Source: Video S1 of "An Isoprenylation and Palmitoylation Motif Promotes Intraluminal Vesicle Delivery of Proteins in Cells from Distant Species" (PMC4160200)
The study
The authors fuse the last eight amino acids of the human small GTPase RhoB (CINCCKVL, a sequence that can be isoprenylated and palmitoylated) to fluorescent proteins, and examine where these fusions go in cells of distant species: human, bovine, amphibian, insect and fungal.

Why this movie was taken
It belongs to the part on the filamentous fungus Aspergillus nidulans. A living hypha expresses GFP-8 (GFP-CINCCKVL, with the unmutated lipidation sequence) from a single-copy construct under the gpdA mini promoter. It was filmed on an inverted widefield fluorescence microscope with a CCD camera. There is one panel, in grey levels; the contrast looks inverted, so dark should mean more GFP, but the paper does not say so for the movie. No second marker is shown. The printed clock runs from 00.000 to 59.742, read here as seconds; with 200 frames that is about 0.3 s per frame. No scale bar is visible in the frames seen.

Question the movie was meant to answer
How is the GFP-8 signal distributed in the living hypha, and does that distribution change over about a minute?

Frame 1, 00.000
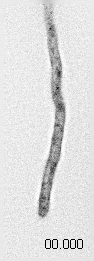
This living *Aspergillus nidulans* hypha is a tube-shaped cell that grows at one end: secretory vesicles deliver membrane and wall enzymes to the rounded apex, while membrane is retrieved just behind it by endocytosis. In work on this fungus, kinesins and dynein carry early endosomes both ways along microtubules, and endosomes mature into vacuoles farther back. The hypha expresses GFP-8, whose CINCCKVL tail offers one cysteine for isoprenylation and two upstream for palmitoylation. If fungal enzymes read this human sequence, the lipids should hold GFP on membranes, and palmitoylation could steer it to particular compartments. The movie tests where GFP-8 resides and whether its carriers move within a minute.

At the start, GFP-8 fills the hypha from the apex back but is uneven, taking stronger signal to mean more GFP. A few compact foci stand out well behind the tip, amid larger ill-defined patches and paler areas, which may be organelles that exclude it. The apex is mottled, without a single dominant cap or a continuous plasma-membrane outline. The foci are probably endosomes or vacuole-related membranes, but no second marker identifies them, and widefield blur mixes membrane with any soluble GFP. The fading distal part probably leaves focus. One frame cannot show motion.

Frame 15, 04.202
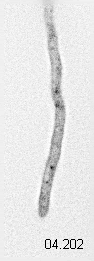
The hypha brings two GFP-8 carriers together within seconds, while the apex makes no visible advance. A subapical focus slides back from the tip by about half a hyphal width over the first 1.8 s, as a second runs tipward from farther back, about one width between 1.2 and 2.1 s. They meet, and a larger cluster shifts another width tipward by 3.0 s, then stays almost in place as a compact spot through 4.2 s. The positions follow on from image to image, so transport explains this better than a rise into focus; whether the two fused or only travelled together cannot be seen. In *A. nidulans*, microtubule plus ends face the tip, kinesin-3 moves early endosomes toward it and dynein moves them back (PMC9802684), so these are probably endosomes. A fainter spot lies closer to the apex at the end.

At the bend, broad GFP-8-rich patches persist, but a small carrier runs tipward into them from behind, about two widths in 2 s, so stationary and moving membranes share this region. The distal focus seen at the start is no longer distinct. Whole-hypha intensity flickers in step with the background, so the overall paling is not evidence of GFP-8 loss.

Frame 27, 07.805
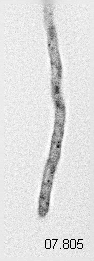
The hypha now moves GFP-8 carriers in opposite directions from the same subapical region. The large focus that had paused there shifts backward at every moment, covering about two hyphal widths in 3.6 s, fastest between about 5.4 and 6.0 s and then more slowly. Over the same time a smaller, fainter carrier runs tipward from beside it along the cell edge, covering close to three widths and reaching a point little more than one width behind the apex by 7.8 s. A third focus, between them, stays at nearly the same level while the small carrier passes it.

Opposite runs past a stationary neighbour cannot come from bulk flow. They fit early endosomes, which in *A. nidulans* are recognised by this two-way, long-range motility (PMC2884189), driven tipward by kinesin-3 and backward by dynein; neither motor nor compartment is labelled here. The backward carrier is elongated along the hypha at 5.4 s and looks double at the end, possibly two nearby carriers or one tubulated endosome.

The bend retains its larger GFP-8-rich patches, while a small focus just behind them moves back by nearly one width by about 5.1 s and then creeps tipward. The apex does not visibly advance.

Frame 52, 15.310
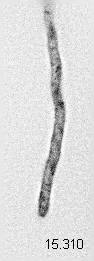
The hypha returns its dominant subapical GFP-8 carrier toward the tip and sends another carrier back from close behind the apex to meet it. The large carrier reverses after 7.8 s, dips back once at about 9.3 s, then moves tipward at every sampled moment, covering about two hyphal widths by 13.5 s, more slowly than its backward run. It stays compact but weaker. From 10.5 s a small focus just over one width behind the apex moves steadily backward along the cell edge, covering nearly three widths by 15.3 s, where the two tracks come together. Its starting point is close to where the small tipward carrier was last seen, so one endosome may have turned round there, although it is not followed through the gap. In *A. nidulans*, early endosomes reaching the tip region load dynein and reverse (PMC2884189).

A third focus, which had paused in the subapical region, creeps tipward from about 9.6 s and is lost by about 11.5 s.

At the bend, broad GFP-8-rich patches persist, while one compact spot shifts tipward into them by over half a width between 9.3 and 10.8 s. The apex neither advances nor gains a clear cap; its later darkening accompanies whole-hypha flicker.

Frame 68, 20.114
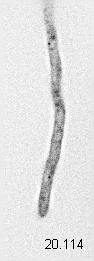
The hypha runs a subapical GFP-8 carrier back from the meeting point, then shows a new compact carrier nearer the tip. A strong focus holds still until about 16.2 s, moves back by a little over one hyphal width by 18.0 s and pauses; it probably turns tipward again from about 19 s. While it is still there, a different focus appears more than two widths nearer the apex at 18.9 s, becomes sharp by 19.2 s and slips back by less than half a width by 20.1 s. The two coexist, so this is not the first carrier returning. Runs, pauses and reversals of this kind fit endosomes changing motor engagement.

From the tip side of the bend, a small focus runs tipward over more than one width between about 17 and 18.3 s, and another sets out at about 19.8 s; the broad patches at the bend stay.

In the distal part, the densest point of a GFP-8-rich structure shifts about half a width tipward by 18 s as the structure sharpens. A small carrier moves back toward it from the tip side, about one width between 18.0 and 19.5 s, then stops beside it.

The apex does not advance, and a focus there at 16.2 s does not last. The hypha looks palest when compact foci are strongest, as per-image contrast scaling would produce, so apical paling does not mean GFP-8 loss.

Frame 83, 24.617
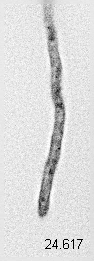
The hypha holds its subapical GFP-8 carrier paused, then runs two carriers back from the tip one behind the other. The carrier barely moves from 20.1 to 21.6 s and is indistinct at 22.2 s. A focus lies about half a hyphal width nearer the apex from 22.5 to 23.1 s, then moves back in every image, covering a little over one width by 24.6 s. About one width ahead of it, a fainter focus moves back over the same period by a similar distance. The pause and restart fit endosomes engaging dynein; the weak image at 22.2 s leaves open whether the first runner is the paused carrier.

A small focus leaves the tip side of the bend and runs tipward by about one width between 20.1 and 21.0 s, then pauses. Another moves back from behind the bend between about 22 and 24.3 s, by a little over one width. In the distal part, the small spot that had stopped beside the larger structure moves tipward by about one and a half widths by 24 s and fades, while the structure stays. Traffic in both directions along the hypha is hard to explain by bulk flow.

A GFP-8 patch just behind the apex keeps its place throughout, probably on a less mobile membrane. The apex does not advance, and its darkening follows the whole-hypha flicker.

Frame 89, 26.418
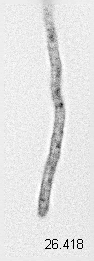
The hypha keeps two subapical GFP-8 carriers moving away from the tip, extending the runs that began at about 23 s. The leading one shifts back without a visible pause, about one and a half hyphal widths from 24.6 to 26.4 s, passing a small spot that had been sitting in its path. The follower covers a similar distance but fades after about 25.5 s, when it closes on the leader and can no longer be separated from it. Steady motion over short gaps supports dynein-driven endosome transport, though neither is labelled.

A third carrier runs back into the bend: it leaves the tip side at about 24.6 s, follows the cell edge for about one and a half widths, and reaches the GFP-8-rich patch there by 26.4 s. The compact focus that sharpens at the bend is therefore an arriving carrier on top of a stationary patch, rather than a patch coming into focus.

The patch behind the apex weakens but keeps its place, again arguing against bulk flow. The apex does not advance, and the overall paling fits the earlier flicker.

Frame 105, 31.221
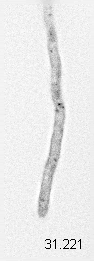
The hypha carries one subapical GFP-8 carrier all the way back to the bend while a second drifts more slowly behind it. The leading carrier keeps moving after 26.4 s, is elongated at 27.0 to 27.3 s, and reaches the tip side of the bend by about 29.4 s, three and a half hyphal widths farther back. It is faint between about 28.2 and 28.8 s, so the last stretch is less certain. At roughly one width per second, the run fits processive dynein-driven transport of an endosome.

At the bend, the carrier that had arrived there overshoots it by nearly one width by 27.6 s, then turns and comes back by about 29 s. These two arrivals account for the single dominant focus resolving into two by 29.7 s and three by 31.2 s, so division of a membrane need not be invoked.

Nearer the apex, another focus becomes compact from 27.6 s and moves back a little over one width by 31.2 s, pausing at about 30 s. Neighbouring carriers with different speeds fit intermittent motor engagement. The patch behind the apex and the distal GFP-8-rich structure stay near their places, and the apex does not advance.

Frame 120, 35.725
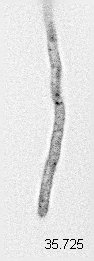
The hypha now keeps its strongest subapical GFP-8 carrier paused or creeping, while a fainter one runs back past it and foci at the bend rearrange. The strong carrier ends its backward drift, holds nearly still until about 32.7 s, then edges tipward by less than half a hyphal width by 35.7 s. Such slow, reversible movement fits an endosome between motor-driven runs, or one tethered or pulled by opposing motors. Farther back, along the opposite cell edge, a faint focus runs backward by nearly two widths from 31.5 to 34.8 s and then stalls, so transport continues while its neighbour waits.

At the bend, the two weaker foci flanking the dominant one fade after 31.8 s. A focus comes tipward from behind the bend, reaches a point about one width behind the dominant focus by 32.7 s and then stays there. A new neighbour appears beside the dominant focus by 34.2 s.

In the distal part, the larger structure shifts tipward by about half a width between 32 and 33 s as the small spot beside it shifts back until about 34 s and then partly returns; opposite movements again oppose bulk flow. The patch behind the apex keeps its place, the apex does not advance, and the apical darkening follows the whole-hypha flicker.

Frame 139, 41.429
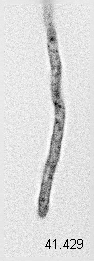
The hypha turns its subapical GFP-8 carrier round and runs it toward the tip, and a smaller carrier leaves the bend in the same direction. The subapical focus creeps tipward until about 38.4 s, slips back by about half a hyphal width to 39.9 s, then reverses and covers one and a half widths tipward by 41.4 s. It is followed through these reversals, although it is faint and drawn out while moving fastest at about 40.8 s.

At the bend, the neighbour beside the dominant focus remains until about 36.6 s. From 37.5 s a small focus moves tipward from there, more than one width by 39 s, and a spot slightly nearer the apex then stays put until about 41 s, probably the same carrier paused. The dominant focus stays, and a new neighbour is beside it by 41.4 s. In *A. nidulans* kinesin-3 drives early endosomes tipward (PMC9802684), so both carriers are probably endosomes engaging that motor.

In the distal part, the small spot shifts slightly back along one cell edge as a second arrives along the other. At 40.5 s they lie side by side, so close that they look like a thin line across the cell, and then separate again. They are two passing carriers rather than a tubule or a septum.

The patch behind the apex holds, the apex does not advance, and apical darkening again follows the flicker.

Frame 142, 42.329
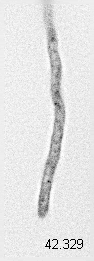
The hypha brings its subapical GFP-8 carrier to the end of a tipward run. The focus, spread out at 41.4 s while moving, covers a little less than half a hyphal width more toward the apex over 0.6 s, sharpens into one compact spot and holds its place from 42.0 to 42.3 s, about three and a half widths behind the apex. Slowing and sharpening together fit a moving endosome that smears less once it stops, as kinesin-driven motion gives way to a stall or a tether; gathering of smaller carriers is not needed.

At the bend, the new neighbour weakens within 0.3 s and is barely distinct by the end, while the focus at the cell edge stays put. The neighbour is too short-lived to tell departure from fusion or defocus. In the distal part, the two small carriers on opposite cell edges are faint, whereas the larger structure beside them remains.

The patch behind the apex keeps its place, and the final paling fits the whole-hypha flicker.

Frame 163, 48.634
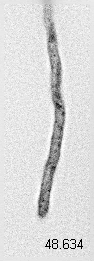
The hypha loses its paused subapical GFP-8 carrier near the end of its tipward run, then a carrier from the same region runs back from the tip. The focus edges about a quarter of a hyphal width tipward by 43.2 s and is indistinct from about 44 to 46 s. A sharp one lies near the same place at 46.2 s and moves back in every image, covering about one and a half widths by 48.3 s, then slows. A stall followed by dynein-driven transport would fit, but the gap leaves its identity open. Farther back, another focus runs backward along the cell edge by nearly one width between 42.3 and 43.2 s.

At the bend, two adjacent foci become one bar across the cell by 44.4 s, then a more diffuse patch; fusion, clustering or a focus change could explain this. On its tip side, two compact foci are present at 48.0 s: one has stayed put since 47.4 s, while the other runs back toward the bend, about one width by 48.9 s.

In the distal part, a small spot sharpens by 43.2 s, stays put until 45.6 s, then moves tipward and fades, so it leaves rather than simply losing focus. The apex does not advance, and its darkening follows the whole-hypha flicker.

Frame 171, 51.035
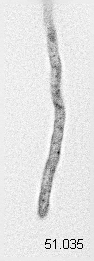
The hypha keeps the same subapical GFP-8 carrier moving away from the tip, as the continuation of the run that began at about 46 s. The carrier creeps at 48.6 to 49.2 s, speeds up from 49.5 s, and covers a little over one hyphal width by 50.7 s. It is faint while moving fastest at 50.4 s and sharp at the cell edge by 51.0 s, still shifting back slowly. It has now gone back about three widths in all. Slow drift, a burst and renewed slowing fit an endosome intermittently driven by dynein, though neither is labelled.

Between this carrier and the bend, one focus stays put from 49.5 to 50.7 s and a neighbour appears across the cell at 50.1 s. The neighbour is gone by 51.0 s, too brief to tell departure from defocus. Behind the bend, a small focus moves back by about one width between 49.5 and 50.4 s. A small spot behind the apex recurs at the same place, so bulk flow again explains the runs poorly.

The bend retains GFP-8-rich membrane as an oblique band, and the distal structure persists while a small spot tipward of it vanishes by 49.5 s. The apex does not visibly advance.

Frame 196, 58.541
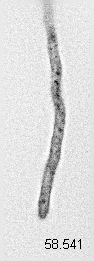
The hypha now concentrates its GFP-8 traffic at and behind the bend, where several carriers run tipward, turn and run back. The subapical carrier does not stay paused: it moves back by another full hyphal width by 52.2 s and then fades.

Behind the bend, one carrier moves tipward from 54.0 s, about one and a half widths in 1.8 s, pauses at the bend at about 56 s, then turns and retraces its path by about 58 s. A second, starting farther back, also moves tipward from about 52.8 to 56.1 s, by well over one width, and a focus then moves back over the same stretch by 58.5 s. At 57.3 to 58.2 s several tracks run close together, so identities may exchange, but the movements in each direction are clear. Prompt reversals fit endosomes switching between kinesin and dynein. On the tip side of the bend, a separate small focus creeps back along the cell edge from 53.1 to 55.2 s and joins the patch there.

By 58.5 s two strong foci lie behind the bend. The stationary GFP-8 patches that underlie this traffic remain. A subapical focus at the cell edge sharpens in place, and the patch behind the apex and the distal structure hold their positions, arguing against bulk flow. The apex does not advance; its darkening follows the flicker.

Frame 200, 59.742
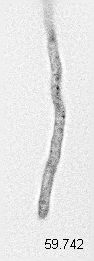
The hypha moves GFP-8 carriers in both directions past one another at and behind the bend. A strong focus shifts back about two-thirds of a hyphal width in 1.2 s, with a pause at about 59 s. Farther back, a small focus moves away from the tip as another moves tipward; they come level at about 59.4 s, and the first then fades. Opposite movement within one stretch rules against bulk flow and fits kinesin- and dynein-driven endosomes, though neither motors nor compartment are labelled.

On the tip side of the bend, a small carrier at the cell edge ends a tipward excursion, turns at about 59 s and sharpens as it moves back; it is separate from the subapical focus seen at 58.5 s, which stays where it was.

The distal structure and the patch behind the apex stay in place, while paling accompanies whole-hypha flicker. Over the minute GFP-8 carriers rearrange repeatedly. The apex does not measurably outgrow the hypha behind it: the whole hypha slides tipward together by about a tenth of its width late in the movie. No lasting apical cap forms, but averaging all images shows a thin excess of GFP-8 along the edges of the tipward part, which single noisy images hide. Some GFP-8 therefore probably lies at the plasma membrane or cortex, although paler organelles in the middle could add to this.

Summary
The hypha holds GFP-8 in a patchy background, in long-lived patches and in compact moving foci, probably membrane carriers to which the lipidated tail anchors GFP. Carriers run both ways. Backward, one covers about two hyphal widths at 4.2–7.8 s, another nearly three from just behind the apex at 10.5–15.3 s, another about six to the bend at 22.8–29.4 s, and another about four at 46.2–52.2 s. Tipward runs are also frequent: a small carrier covers nearly three widths at 4.2–7.8 s, the large one returns about two at 9.3–13.5 s, one leaves the bend at 37.5–39 s and another covers two widths at 39.9–42 s. Behind the bend, carriers turn round and pass one another at 54–59.7 s. In *A. nidulans*, kinesin-3 and dynein move early endosomes this way (PMC9802684), and long-range two-way motility is their hallmark (PMC2884189), so these are probably endosomes, although neither motors nor compartment are labelled. A patch behind the apex, patches at the bend and a distal structure mostly keep their places, arguing against bulk flow. The apex shows no measurable growth relative to the hypha behind it. Whole-hypha flicker is mostly per-image contrast scaling; judged against background noise, total signal changes by only a few percent, although it is not calibrated.

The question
The movie answers most of it. GFP-8 is spread unevenly along the hypha, with mobile foci, longer-lived patches and no lasting apical cap. Single images show no continuous outline, but the average of all images shows a thin excess along the edges of the tipward part, so a plasma-membrane or cortical share is likely; central organelles that exclude GFP-8 could contribute. Foci rearrange within seconds, at up to one or two hyphal widths per second, while the overall pattern of foci, patches and diffuse background persists for the minute. The runs at 4.2–7.8, 10.5–15.3, 22.8–29.4, 39.9–42 and 46.2–52.2 s show movement best. Compartment identity, the membrane-bound fraction and dependence on lipidation remain open, without a second marker or a cysteine-mutant control here.

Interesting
1. Carriers alternate slow drift, bursts and pauses, and single ones reverse: one is followed from 27.6 to 43.5 s drifting back, creeping tipward, slipping back and then running tipward. They could be endosomes changing motor engagement. I am confident of movement in both directions, moderately confident of endosomes, and less sure of identity where tracks fade or cross. Test: FM4-64 or labelled RabA/RabB, plus benomyl and dynein or kinesin-3 mutants.

2. A patch behind the apex and patches at the bend stay nearly in place while carriers pass them or stop there. They could be late endosomes, which are relatively static in this fungus (PMC2884189), Golgi membranes or, near the tip, the endocytic region. I am confident of their persistence, with low confidence about identity. Test: colocalise with late-endosome, actin-patch and Golgi markers, and photobleach them to measure exchange.

3. A small carrier reaches a point little more than one width behind the apex at 7.8 s, and one sets out backward from nearly the same place at 10.5 s. It could be one endosome exchanging kinesin for dynein near the tip, as proposed for early endosomes (PMC2884189), but it is not followed between. Confidence is moderate for the two runs and low for their identity. Test: image GFP-8 with labelled dynein at faster rates, and in a dynein mutant, where carriers should accumulate at the tip.

